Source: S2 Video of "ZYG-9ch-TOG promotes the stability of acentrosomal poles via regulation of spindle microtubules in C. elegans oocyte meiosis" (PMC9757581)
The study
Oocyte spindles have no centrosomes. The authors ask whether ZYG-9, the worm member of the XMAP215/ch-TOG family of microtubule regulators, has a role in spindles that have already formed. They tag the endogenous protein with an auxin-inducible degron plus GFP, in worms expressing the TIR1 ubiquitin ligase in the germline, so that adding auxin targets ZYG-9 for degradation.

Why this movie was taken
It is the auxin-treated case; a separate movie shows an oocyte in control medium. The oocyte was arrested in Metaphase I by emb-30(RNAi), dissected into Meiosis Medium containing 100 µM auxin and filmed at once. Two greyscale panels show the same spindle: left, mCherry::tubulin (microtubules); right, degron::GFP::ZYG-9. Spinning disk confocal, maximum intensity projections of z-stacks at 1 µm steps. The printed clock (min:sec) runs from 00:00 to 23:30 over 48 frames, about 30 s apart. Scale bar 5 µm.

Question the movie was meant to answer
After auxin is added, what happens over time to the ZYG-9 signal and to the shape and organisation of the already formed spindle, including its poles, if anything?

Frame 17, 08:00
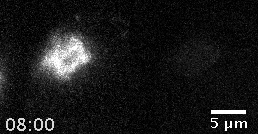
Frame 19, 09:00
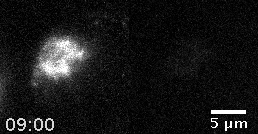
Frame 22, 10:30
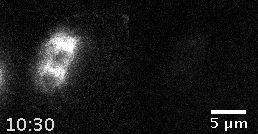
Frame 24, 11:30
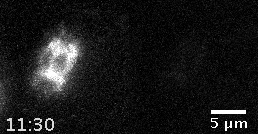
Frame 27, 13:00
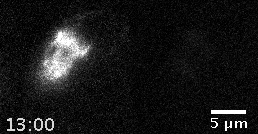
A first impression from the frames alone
A third microtubule focus keeps returning at nearly the same place. Seen: a pointed corner or spur appears on the same flank at 08:00-09:00, 10:00, 12:00-13:00, 18:00-19:30 and 23:30, at a similar field position each time, with broader or smoother outlines between. The notes treated these as separate splits that re-merge. Inference: there could be one lasting extra focus that is drawn in and out or turned in and out of view, or a fixed site such as the cortex that pulls bundles outward. Either would differ from random fragmentation of a pole. A spindle wobbling between two preferred orientations would also produce a repeating corner.

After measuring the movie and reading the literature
Recurring spindle corner is not a third pole
In this one worm egg treated to remove ZYG-9, a pointed corner does come and go on one side of the spindle, but another corner does so just as often, so the movie gives no good reason to call it a special third focus or a fixed pulling site.

The test that would settle this, following the corner in 3D with a pole marker and a membrane marker, cannot be run: the movie is a projection of tubulin and ZYG-9 only. What follows is from one oocyte.

After auxin the spindle outline becomes angular. The first reader saw a pointed corner return on one flank and asked whether it is a lasting third focus or a fixed pulling site. The corner is real in half of the listed frames: 6 of 12 hold (19, 21, 25, 26, 27, 48), and 6 do not. At its strongest it stands 4-5 pixels (about 0.6-0.8 um) beyond a fitted ellipse. Noise alone gave none above 3 pixels in 100 trials, and planted 4-pixel spurs were found 95% of the time.

That it returns at one special place is not supported. In frames 13-48 the claimed corner passes 3 pixels in 13 of 36 frames, and so does the lower-right corner of the other pole, which lasts longer. Measured in spindle coordinates the counts are 11 and 12, with 5 and 4 for the two left-hand corners, so the right side is favoured but not one corner. The claimed corner is also present at frames 4-5, before its supposed start, and its tip moves about 0.4-0.9 um.

Among other movies, none of four checked shows a single returning focus (S3, S4, S6, S7; S6 and S7 are shorter). In auxin movie S3, corners appear in 45 of 60 frames and in all four quadrants. In S6 and S7, ASPM-1 poles broaden and fragment.

Several results limit my own reading. Corners are not a signature of ZYG-9 loss: S3 has them in 7 of its first 8 frames, and the untreated S4 oocyte in 6 of 33. Tilt is clear at frames 16-19, where the axis swings and the spindle shortens, but across the movie corners are as common at high as at low aspect ratio (21/32, 10/16), and other proxies conflict.

The best account is that the spurs are edges and lobes of broad, square-ended, probably splitting poles on a spindle that sometimes tilts. Their cause is untested. The paper already reports poles that split, and an unstable multipolar structure, and prints a still from this interval. The nearest other study, with ASPM-1, describes mobile ectopic poles that fuse back. What would be new is one returning place, and the counts do not bear it out.

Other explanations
1. Real transient splitting of the upper pole into two lobes (f19-22, f25-28). For: two bright lobes with a notch at f21 and f27; the paper's pole splitting. Against: no pole marker. Compatible with the best reading; about 0.6 for at least one episode.
2. One lasting third focus drawn or turned in and out of view. For: UR is one of the two commonest corners, with runs at f26-28 and f33-35. Against: LR as common, low lag-1 (0.29), falls to about 1 px in some gaps such as f29-30, none seen in S6/S7. About 0.08.
3. Fixed cortical pulling site. Against: tip SD about 0.4-0.9 um, angle no tighter in the field than relative to the axis (12 vs 9 deg, both window-limited); the faint arc in the average lies along the top of the field, not at the tip. No membrane marker. About 0.05.
4. Rigid wobble of an unchanged square-ended spindle. For: f16-19 swing; S3's early frames already angular. Against: spurs at similar axis (f21, f27) and no aspect relation. About 0.17 as the whole account.
5. Noise, saturation, repeated frames: excluded for the strong frames.

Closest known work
PMC9757581 (source; passages read): same movie; reports pole splitting and unstable multipolarity, not a recurring site.
PMC9851561 (opened), the nearest other paper: zyg-9/tac-1 temperature-sensitive metaphase upshifts give mobile ectopic ASPM-1 poles in 5/17, 8/12 and 8/18 oocytes and 0/19 controls, often fusing with an established pole, plus partly split poles. Same kind of transient extra pole, with a marker; no fixed place described in passages read.
PMC8963883 (opened): acute dynein depletion splays both poles; also describes human poles that split and return.
PMC11398696 (opened): ZYG-8 depletion gives elongation and multipolarity.
Left as new: only the claim of one returning place, which the counts do not support.

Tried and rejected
A contour-angle corner detector caught only 3 of 12 claimed frames (21, 27, 48); replaced by ellipse residuals, which pass a planted-spur test. Tilt as sole cause: conflicting proxies. Alternation of UR with LR: rho -0.13, p 0.46. Fixed field position: not tighter than relative to the axis. Depletion as the cause of corners: not shown, because S3's early frames and some side-on S4 frames have them. A check stopped on one S3 frame (46) with a bad outline; redone without it. Counts for S3 above 4 px differ between a check (33/61, any angle) and a check (28/60, after rotation into spindle quadrants, which softens peaks). The synthetic null covers pixel noise, not biological shape. No formal test between corners: one oocyte, correlated frames.

